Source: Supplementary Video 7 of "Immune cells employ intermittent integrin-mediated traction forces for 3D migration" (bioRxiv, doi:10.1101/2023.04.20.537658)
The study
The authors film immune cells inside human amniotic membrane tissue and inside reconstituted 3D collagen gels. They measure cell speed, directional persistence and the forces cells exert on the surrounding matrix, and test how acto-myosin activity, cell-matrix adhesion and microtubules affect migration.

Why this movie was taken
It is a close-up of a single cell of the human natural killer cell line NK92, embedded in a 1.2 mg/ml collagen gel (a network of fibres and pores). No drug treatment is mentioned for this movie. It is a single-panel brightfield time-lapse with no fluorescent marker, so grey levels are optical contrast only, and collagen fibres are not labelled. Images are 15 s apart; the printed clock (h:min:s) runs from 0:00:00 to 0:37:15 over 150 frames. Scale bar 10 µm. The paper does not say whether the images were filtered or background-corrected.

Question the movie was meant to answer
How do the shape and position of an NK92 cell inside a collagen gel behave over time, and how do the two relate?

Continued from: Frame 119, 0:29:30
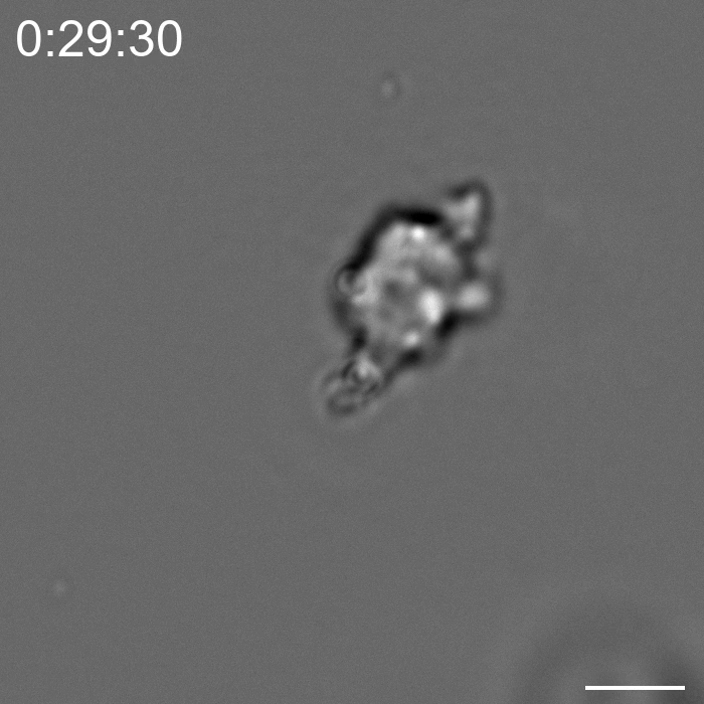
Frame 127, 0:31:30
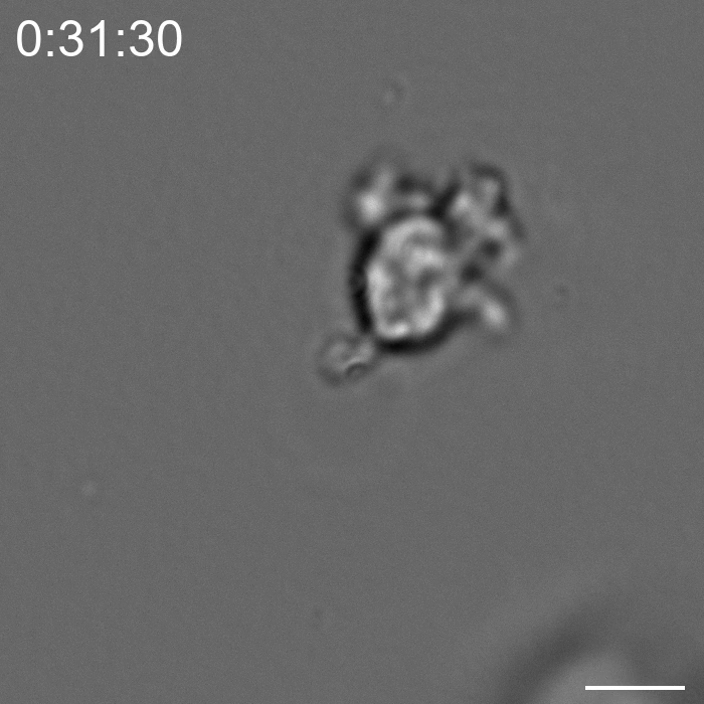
The NK92 cell keeps its tail at the rear but loses its single leading point, spreading protrusions across the front half. The corner wedge sharpens until 0:30:15, then within 15 s breaks into a lobed, ruffled fan that spreads about 3 µm outward and down the adjacent flank. The flank knob loses its outline and a slender finger occupies its place, while a new lobe about 5 µm long grows from the opposite shoulder by 0:31:30. My reading that activity was focusing on the axis therefore did not hold. Actin-driven branching into several gel pores is likely, though some rounded lobes could be blebs.

The body becomes a smooth oval about 10 µm wide without moving appreciably, so contraction has probably pushed cytoplasm into the protrusions while the nucleus waits.

The tail draws in about 2–3 µm, mostly by 0:30:45, then stalls as a uropod-like bulb behind a narrow neck, perhaps because the bulb is anchored or caught behind a pore.

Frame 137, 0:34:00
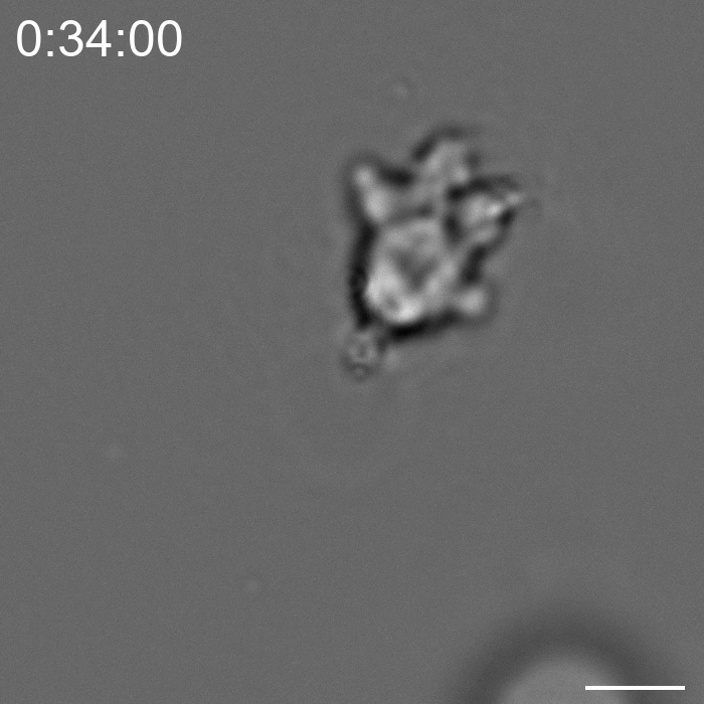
The NK92 cell keeps its front–rear order but still divides its protrusive effort among several sites. The lobe on one shoulder broadens by 0:32:00 while the opposite fan shrinks to a rounded lobe and the finger shortens to a stub. By 0:33:15 the shoulder carries a smooth, bright sphere about 3–4 µm wide, which tapers into a horn by 0:34:00; this fits a bleb that inflated and was recaptured by cortical actin, although tilting out of focus could add brightness. Meanwhile a spike between the two shoulders grows into a lobe reaching about 3 µm beyond the former front, and the old fan site becomes pointed again, suggesting renewed actin assembly.

The body's rear edge advances only 1–2 µm as its oval becomes shorter and angular, probably because contraction moves cytoplasm forward. The tail bulb shrinks from about 5 to 3.5 µm and swings sideways by roughly 2 µm, so it is at most loosely anchored.

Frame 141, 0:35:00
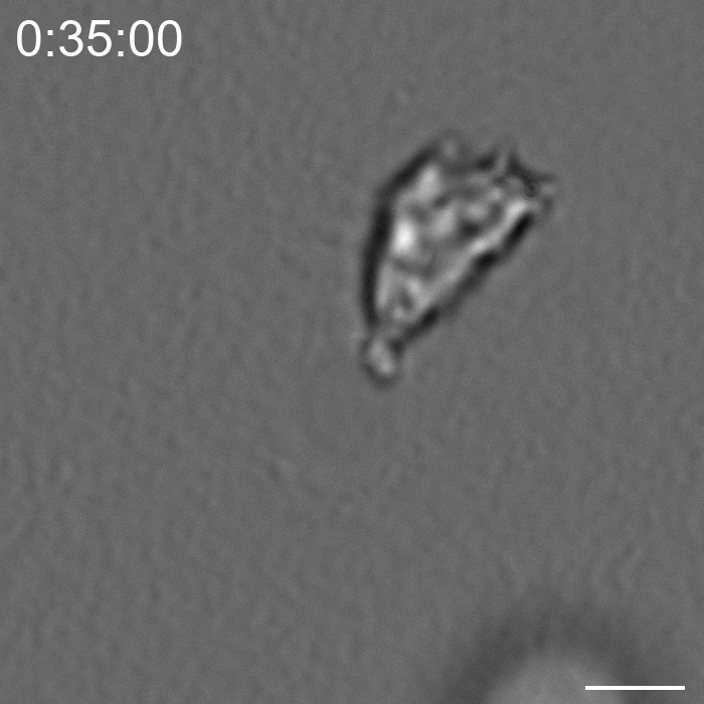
The NK92 cell consolidates its scattered protrusions into one broad, fan-shaped front, its clearest wedge-like polarity so far. The shoulder horn vanishes within 15 s, leaving a smooth flank. The stub on the opposite side swells to about 4 µm by 0:34:15, then deflates and is gone by 0:35:00. Its smooth, rapid rise and fall fits a pressure-driven bleb better than a persistent actin finger. The central lobe broadens until 0:34:30, while the deep gaps between it, the body and the remaining corner fill in by 0:34:45. Cortical tension probably straightens the flanks as cytoplasm returns from lost protrusions; the nucleus may also move forward, but the oval body is no longer distinct.

By 0:35:00 the far corner has advanced 2–3 µm and bears new spikes, suggesting renewed actin assembly, while the central lobe draws back about 1 µm. The tail bulb swings roughly 2 µm sideways without retracting, and the cell remains about 26 µm long. This is mainly reshaping and reorientation, with little net travel.

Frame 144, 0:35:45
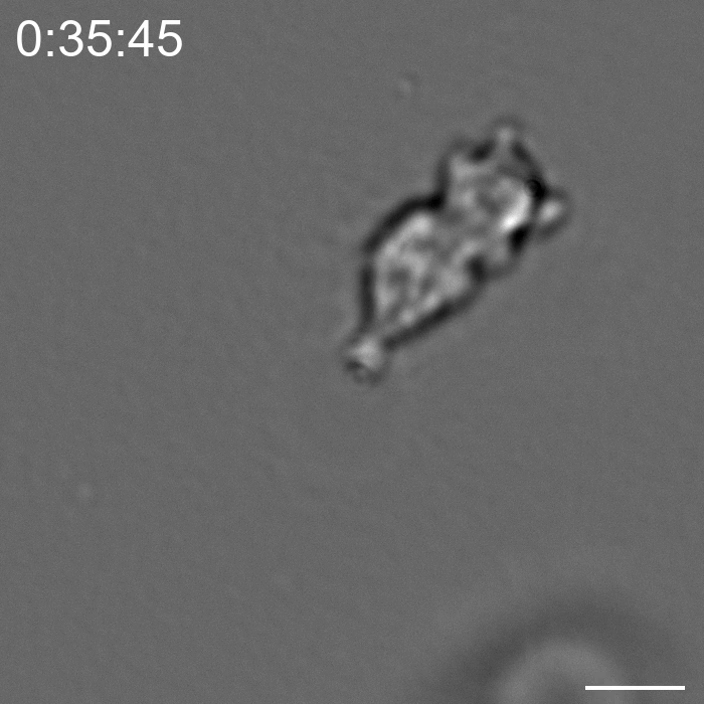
The NK92 cell loses its wedge-shaped front within 15 s and channels protrusion into a smaller head beyond a new waist, so the consolidation I described was transient. The broad shoulder withdraws by about 4 µm as a notch opens beside it at 0:35:15. By 0:35:30 both flanks are indented, and the rear part rounds up to about 10 µm wide. The indentations then stay almost fixed, about 8 µm apart, which suits a collagen pore, though a stable contractile ring could look the same.

The head extends a slender finger about 2–3 µm farther, while a bead on its side inflates into a knob about 3 µm wide. Actin probably drives the first and cortical pressure the second.

By 0:35:45 the compartments blend across the waist, perhaps because cytoplasm is beginning to pass forward. The bulky rear probably still holds the nucleus. Its tail bulb swings 1–2 µm sideways without retracting, so the cell lengthens to about 28 µm but hardly travels.

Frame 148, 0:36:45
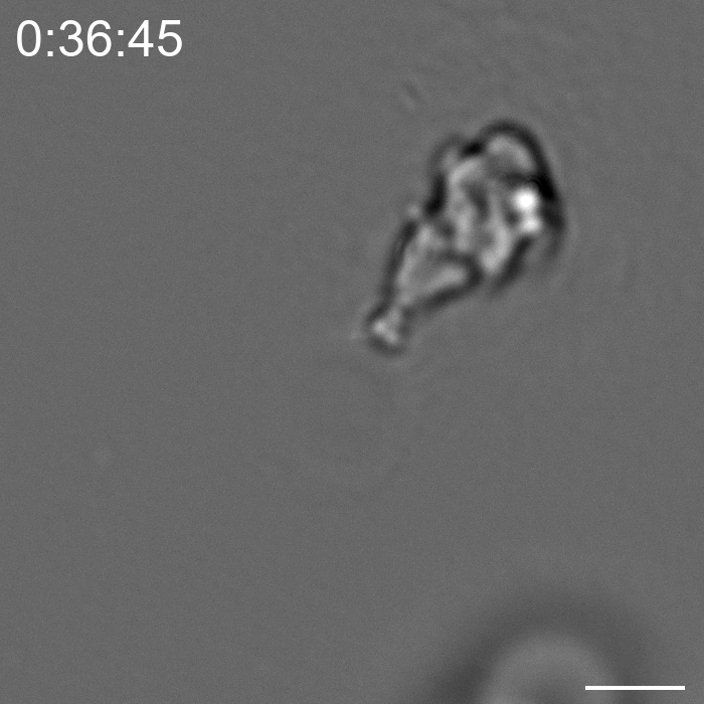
The NK92 cell begins moving its bulk through the waist, repeating the rear-emptying cycle seen around 0:28. The two indentations stay within about 1 µm of their places while the rear compartment shrinks from roughly 10 to 7 µm wide and the head broadens. A waist that holds still as the cell body slides past it favours a collagen pore over a ring travelling with the cell. Myosin contraction at the rear is probably pushing cytoplasm forward; the nucleus may be following, but it cannot be identified.

The tail bulb, which only swung sideways before, now advances 3–4 µm, faster after 0:36:15, and the cell shortens by about 4 µm.

In the head, the side knob mostly deflates by 0:36:00, as a bleb would. The slender finger's base then fills out into a smooth, rounded lobe without its tip advancing, consistent with incoming cytoplasm under pressure. The cell therefore gains ground at its rear rather than its front.

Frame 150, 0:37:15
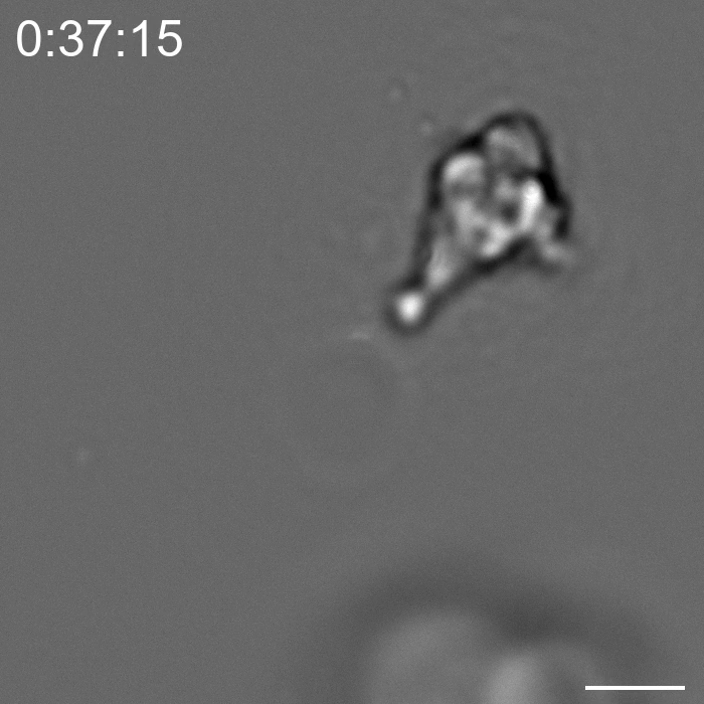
The NK92 cell completes the passage begun at the waist, ending the movie as a broad body with a thin trailing uropod. The rear compartment empties from about 7 µm wide into a narrow cone, and the waist indentations smooth away, the one on the steeper flank last. The new straight flanks still pass close to both former notch sites, so a fixed collagen pore remains plausible, with the rear now thin enough to slip through. Myosin contraction probably drives this; the nucleus may have followed, but it is not identifiable.

The tail bulb moves about 3 µm, first toward the head and then partly sideways, while the front gains only about 1 µm. It becomes compact and bright, partly perhaps through focus.

The side bleb merges into a smooth shoulder by 0:37:00, and a small projection emerges at the opposite corner by 0:37:15, so probing continues. Across the movie, repeated reshaping often yields little travel; the clearest advances come when an elongated cell empties and retracts its rear.

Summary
The NK92 cell works in two modes: stationary probing, then stepwise amoeboid-like movement. Until about 0:24, it extends and withdraws spikes, beads, ruffles and one larger lobe (from 0:08:15, gone by 0:14:30), but its mostly rounded body stays within about 3 µm of its start. At 0:24:45 it stretches at both ends. By 0:26:00 one end swells into a head, and by 0:27:15 the cell has a single front–rear axis. The rear compartment then empties through a narrow neck and the tail is pulled in (0:27:30–0:28:45). Protrusions scatter and progress slows to about 1 µm/min until 0:35:45. A second waist forms at 0:35:30, and the rear empties again by 0:37:15, leaving a uropod-like tail. In other leukocytes, actin extends the front, myosin squeezes the rear through pores, and a forward-placed nucleus can gauge pore size (PMC12307229). A similar division of labour probably operates here, but neither protein, nor the nucleus, nor the collagen is labelled.

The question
For this cell, shape and position are clearly linked. Compact, rounded shapes go with staying put: the centre moves about 2 µm from 0:00:00 to 0:15:00. Polarised, elongated shapes go with travel: it moves about 17 µm from 0:27:15 to 0:37:15, on average 1.7 µm/min, ending roughly 24 µm from its start. Movement has two parts. Growth of the head first carries the centre of the outline about 6 µm (0:24:45–0:27:15) while the rounded body waits. The body then advances when the extended cell empties and shortens its rear, at about 3–4 µm/min (0:27:15–0:28:45, 0:35:45–0:37:15). Elongation alone is insufficient, as the failed lobe at 0:09:15 shows. The movie answers the descriptive question clearly, but cause only partly: it shows one cell, in projection, with two such advances.

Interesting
1. The cell finally leaves close to the side that carried the ruffled cap and fan (0:13:45–0:15:30) and spikes and ruffles before departure (0:20:00–0:24:00), not the side that carried projections at 0:00:00, which lies roughly 70° away. It could retain a recent polarity bias, or a local pore could favour that side. Confidence is low with one cell. Testing: map protrusions in many cells, with labelled actin and imaged collagen.

2. The waist around 0:36 stays within 1–1.5 µm while the cell empties past it; at the neck around 0:28 one edge stays equally still but the other slips back about 2 µm. Collagen pores may gate each advance, perhaps through the nucleus. Confidence is good that the waist is fixed, moderate for the neck, low on the cause. Testing: label nucleus, myosin and collagen, and vary pore size.

3. The tail moves in jumps: about 5 µm in 30 s by 0:28:45, then only a few micrometres in the next seven minutes while the front is remodelled, then about 5 µm in the last minute. An adherent or wedged uropod could hold the cell back until contraction frees it. In T cells a stable uropod needs microtubules, which limit RhoA/ROCK signalling (PMC2808253), so these may matter too. Confidence is moderate about the timing, low on the cause. Testing: image collagen displacement around the tail, block integrins, and depolymerise microtubules. No organelle can be followed to the tail, because the ring-like mark that seems to lag there stays at one place in the image throughout and is probably optical.

